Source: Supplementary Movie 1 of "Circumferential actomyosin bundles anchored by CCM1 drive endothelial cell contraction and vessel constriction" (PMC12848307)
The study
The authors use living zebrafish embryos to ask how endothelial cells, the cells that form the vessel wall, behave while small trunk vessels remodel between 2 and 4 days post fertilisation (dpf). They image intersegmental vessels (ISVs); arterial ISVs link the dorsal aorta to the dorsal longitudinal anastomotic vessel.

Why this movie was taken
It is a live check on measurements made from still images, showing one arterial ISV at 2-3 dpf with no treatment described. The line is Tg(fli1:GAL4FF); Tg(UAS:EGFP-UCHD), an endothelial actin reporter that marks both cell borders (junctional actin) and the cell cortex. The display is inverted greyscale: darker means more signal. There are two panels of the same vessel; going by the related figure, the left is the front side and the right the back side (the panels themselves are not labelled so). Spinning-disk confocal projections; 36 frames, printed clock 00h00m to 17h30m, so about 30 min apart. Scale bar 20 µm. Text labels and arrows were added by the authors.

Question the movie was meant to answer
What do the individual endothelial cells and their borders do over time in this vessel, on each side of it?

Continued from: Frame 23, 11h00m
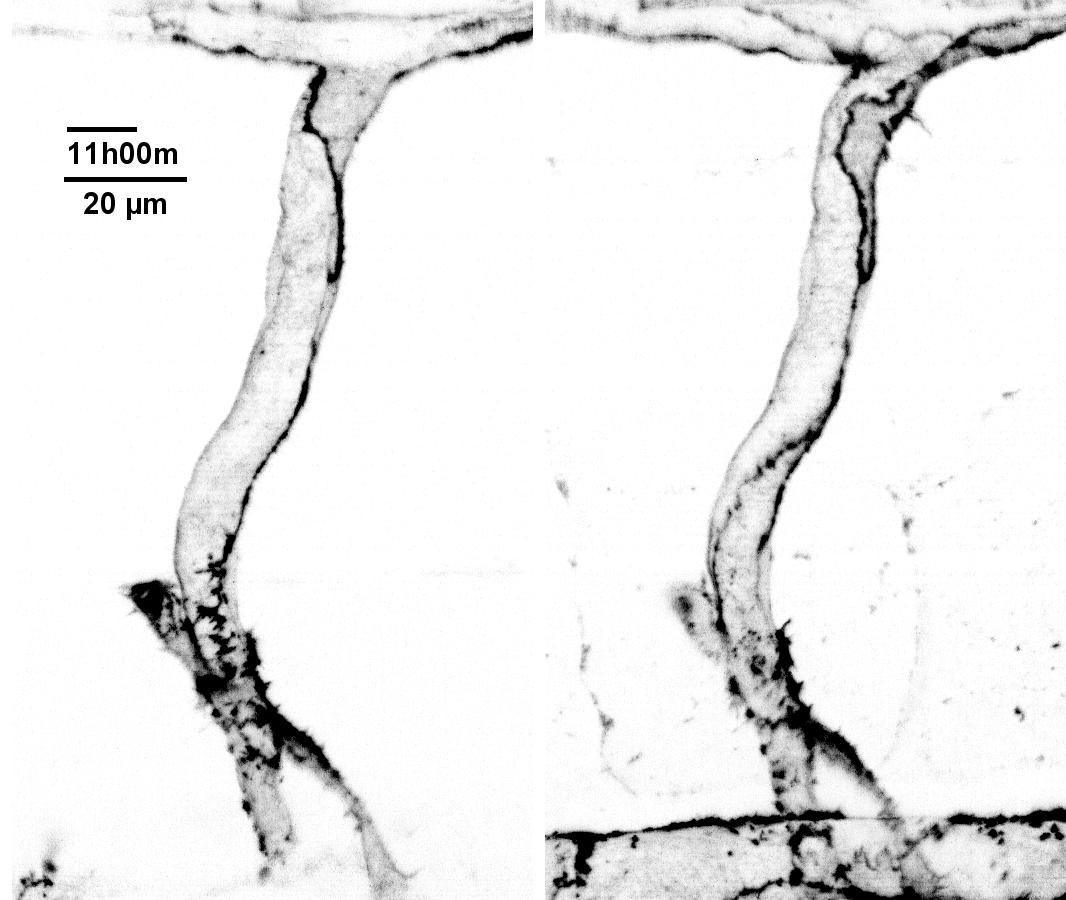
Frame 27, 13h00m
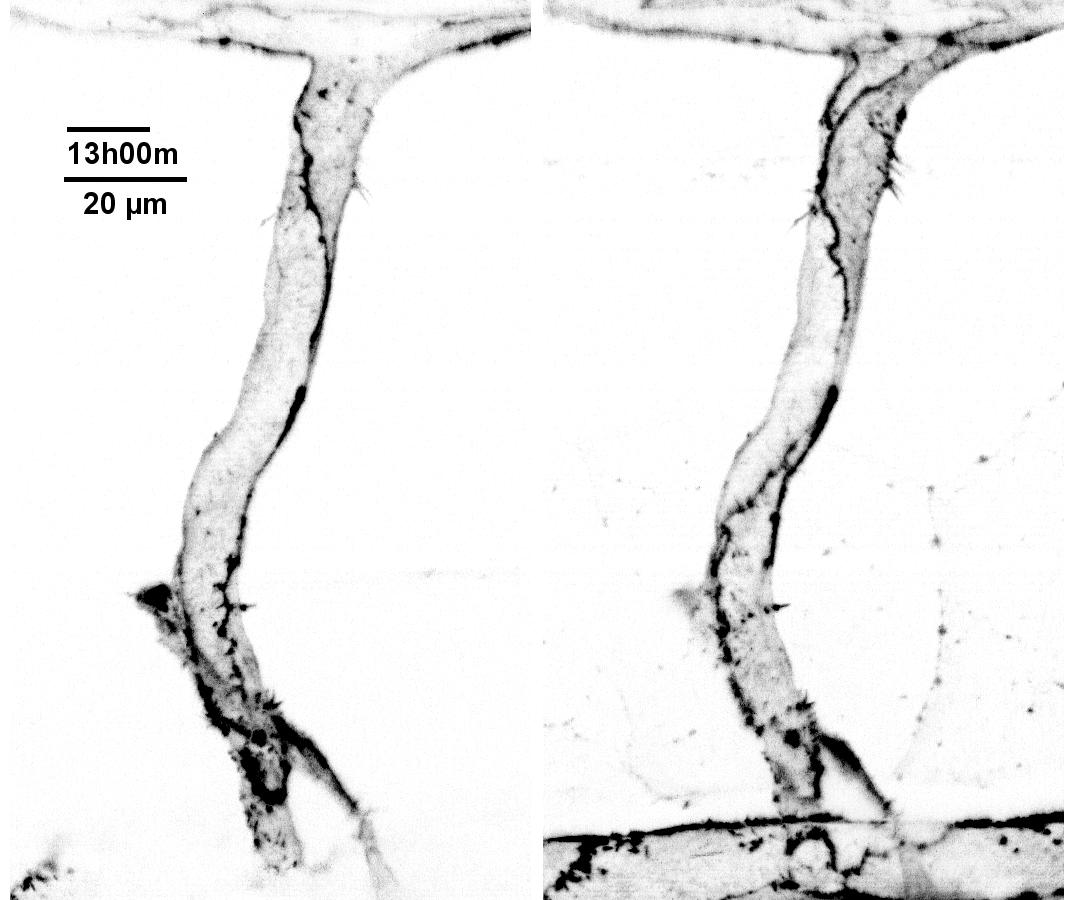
The upper cell is now advancing strongly down the wall, and the middle cell's self-sealed stretch has nearly gone. The upper cell's tip moves another 17 µm or so toward the aorta while the lower cell's barely shifts, so only about 5 µm of fine seam separates their dense ends at 12h00. By 13h00 these ends have merged into a thick actin rod, so any remaining seam is no longer than about 9 µm. The tip leads as a narrow tongue, and after 12h00 the upper cell broadens behind it, with serrated borders and filopodia. Near the dorsal vessel it widens on the back from about 3 to 10 µm and on the front from about 1 to 4 µm; gain on both faces means true spreading, not rotation. Elongation followed by spreading suggests active migration along the tube.

The lower cell's oblique border fragments around 12h00, then becomes a continuous zigzag again, and its front border loses many spikes.

At the base, a dense actin band crosses the front of the vessel, linking the spiky cell to the slanting branch, until 12h00, then breaks into scattered clusters. In other arterial ISVs the sprout from the cardinal vein connects temporarily and then disconnects [PMC6737902]; this may be an early step of such a separation. No gap opens.

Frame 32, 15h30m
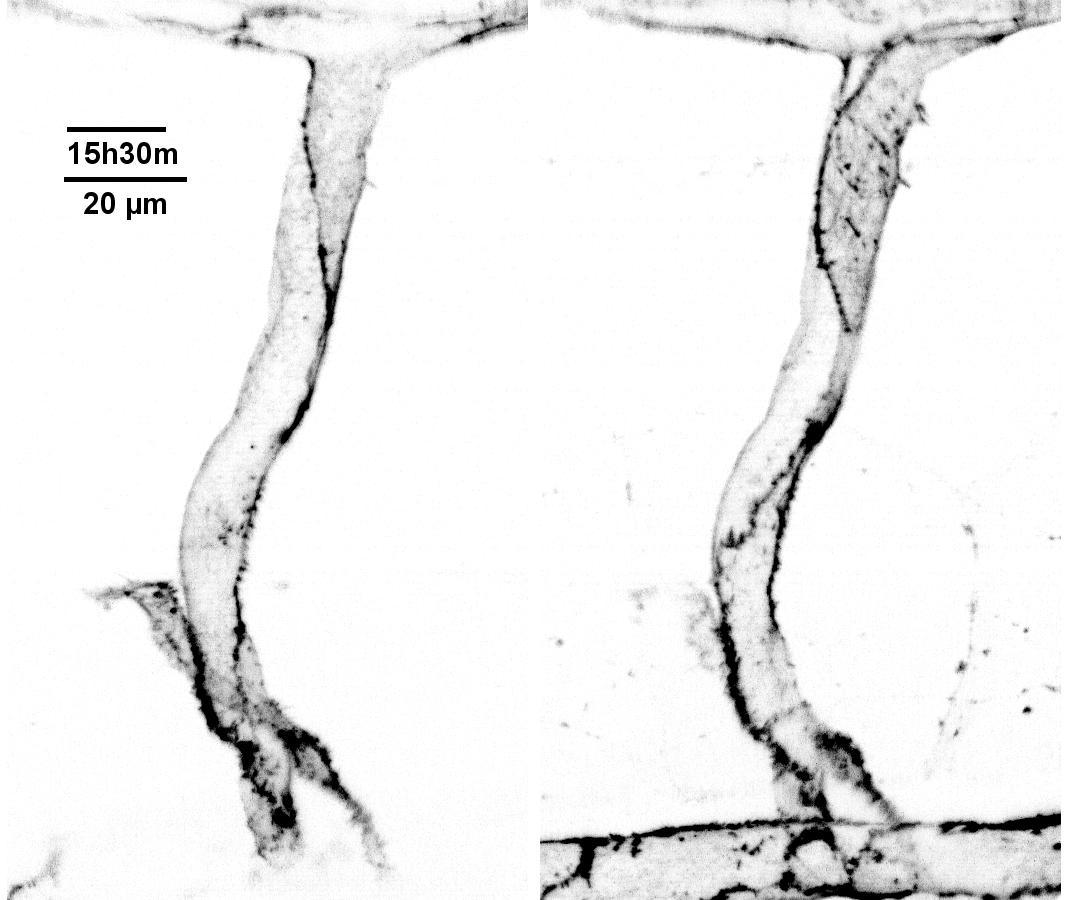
The upper and lower cells have closed the gap between them, so the middle cell's self-seam is almost or entirely lost. The rod compacts by 13h30 to a dense actin node about 3 µm across, as the lower cell's oblique border reaches some 6 µm higher and the upper cell's thin tongue lies just above it. The two cells may now touch there, returning the wall to cells lying side by side, but actin cannot show which membranes meet. The node then lengthens and shifts about 6 µm toward the aorta by 15h30, as if the upper cell keeps pushing past its neighbour.

The upper cell meanwhile broadens on both the back and front walls, and the tube near the dorsal vessel widens with it. By 15h30 its borders are straighter, filopodia are fewer and oblique cortical actin streaks are prominent, suggesting protrusion giving way to tension. The lower cell's oblique border turns more lengthwise but stays zigzag.

At the base, scattered clusters resolve into a lengthwise border below a fine arched one, probably ordering junctions. The slanting branch now ends bluntly against the vessel and no band joins it to the spiky cell. That cell loses its dense tip around 14h00 and re-extends a slim midline process by 15h30, so its retraction was temporary. The tube stays unbroken.

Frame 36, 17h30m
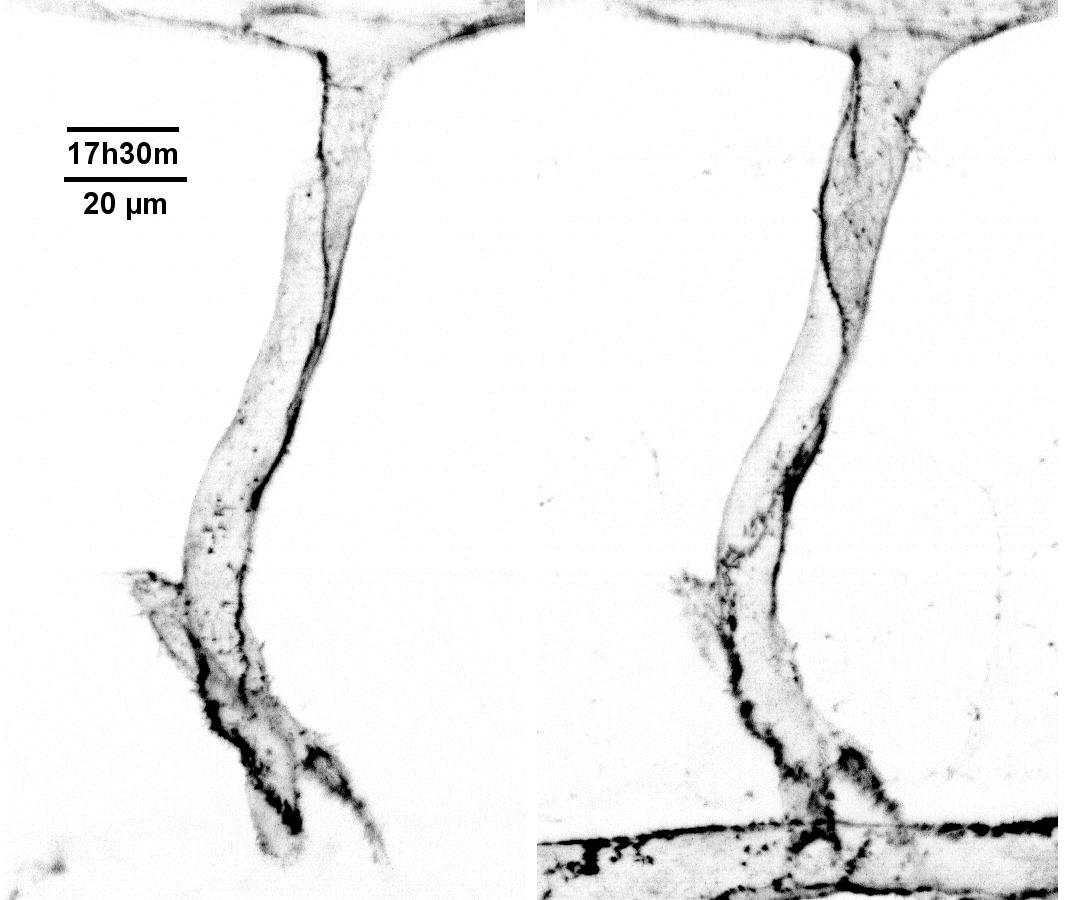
The upper and lower cells have probably consolidated the contact that ends the middle cell's self-sealed state. Their dense node moves about 8 µm further toward the aorta and stretches into an actin-rich spindle; at 16h00-16h30 two borders flank a narrow tongue just above it. This favours cells sliding side by side, although actin cannot exclude a remnant seam. Self-sealing thus formed, grew and largely reversed within about 14 hours, without a visible gap. The tube at that level narrows from about 12 to 10 µm, close to its width at the start.

The upper cell's oblique cortical streaks fade while its broad part holds its place. The lower cell's zigzag border breaks into clusters, briefly reconnects as a step at 16h30, then becomes a mesh of short struts, probably overlapping edges under remodelling.

At the base, the arched junction fragments at 16h30 and disappears from the back wall by 17h00, while lengthwise borders become more continuous on the front. Cells there have probably shifted toward side-by-side contact. The spiky cell shortens its slim process by 16h30 and ends as a filopodia-bearing stub, so it is still probing rather than advancing. The slanting branch stays blunt-ended but still touches the vessel, so it has not visibly separated.

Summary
An arterial ISV stays a closed tube while its few endothelial cells change how they share the wall, remodelling their junctions and associated actin. At 00h00m, a lengthwise border on the back wall ends at a dense actin patch. By 02h30m, a pale middle cell probably encircles the tube and meets itself along a self-seam. As the upper and lower cells' tips draw apart, the seam lengthens from about 11 µm to over 20 µm by 04h30m and 28-29 µm by 07h00m-08h30m. The process then reverses: the upper cell advances toward the aorta, cutting the seam to about 17 µm at 11h00m, about 5 µm at 12h00m and a compact actin node by 13h30m. The upper and lower cells then probably touch and slide past each other, so cells lie side by side again. The tube at seam level widens from about 10 to 14-15 µm as the seam grows, then narrows back to about 10 µm. Near the base, an actin band joining a spiky cell to a slanting branch breaks up after 12h00m. No gap is visible in the wall.

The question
The movie answers this partly. It shows clearly that borders are mobile and their arrangement reversible: on the back, a seam forms (00h00m-02h30m), lengthens (to 07h00m-08h30m) and shortens (to 13h30m). The front at seam level keeps a broad wall with few borders, which supports one cell wrapping around; a fine line along one margin leaves some doubt. The upper cell narrows on the back without gaining front wall, and later spreads on both faces, so vessel rotation cannot be the main cause. The wall probably goes from multicellular to locally unicellular and back. In pruning vessels, a self-wrapped cell can erase its seam by self-fusion [PMC4401649]; here the seam stays visible and reopens to the neighbours. Cell identity is inferred from borders and cortical density, actin cannot prove the final contact or show which cell drives each shift, and one untreated vessel cannot show how common this is.

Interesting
1. The self-sealed stretch is widest, and its front actin most clearly transverse, at about 04h30m-08h00m; the striae lose this orientation from 08h30m as the tube narrows. One cell's circumferential actin may set local girth, or the bundles may respond to stretch. I am confident of the width change, moderately sure of the striae because the cortex also dims. Laser cutting of bundles with a myosin reporter, and imaging every minute, would test this.

2. The two neighbours move differently: the upper cell advances as a narrow tongue led by dense actin and then widens, while the lower cell's back border repeatedly switches between smooth, zigzag and fragmented. Different polarity, tension or flow sensing could explain this. Junction-based lamellipodia in another zebrafish vessel last about 6 minutes [PMC6119192], so half-hour frames only sample the switching. I am moderately sure of the difference. Mosaic single-cell labelling with faster imaging, and flow or Rac/Arp2/3 perturbation, would test the causes.

3. The midline process is long at 00h00m-07h00m, a stub at 08h30m, and only briefly extended around 10h00m and 15h30m. The band linking that cell to the slanting branch breaks up after 12h00m, leaving the branch blunt-ended. In other work, a sprout from the cardinal vein connects to the ISV and, where the ISV stays arterial, disconnects and gives lymphatic precursors at the midline [PMC6737902]. This may be that separation, still incomplete at 17h30m. I am confident of the band's loss, but unsure of identity. A prox1a or lyve1b reporter and longer imaging, at lower light dose to exclude phototoxicity, would test this.

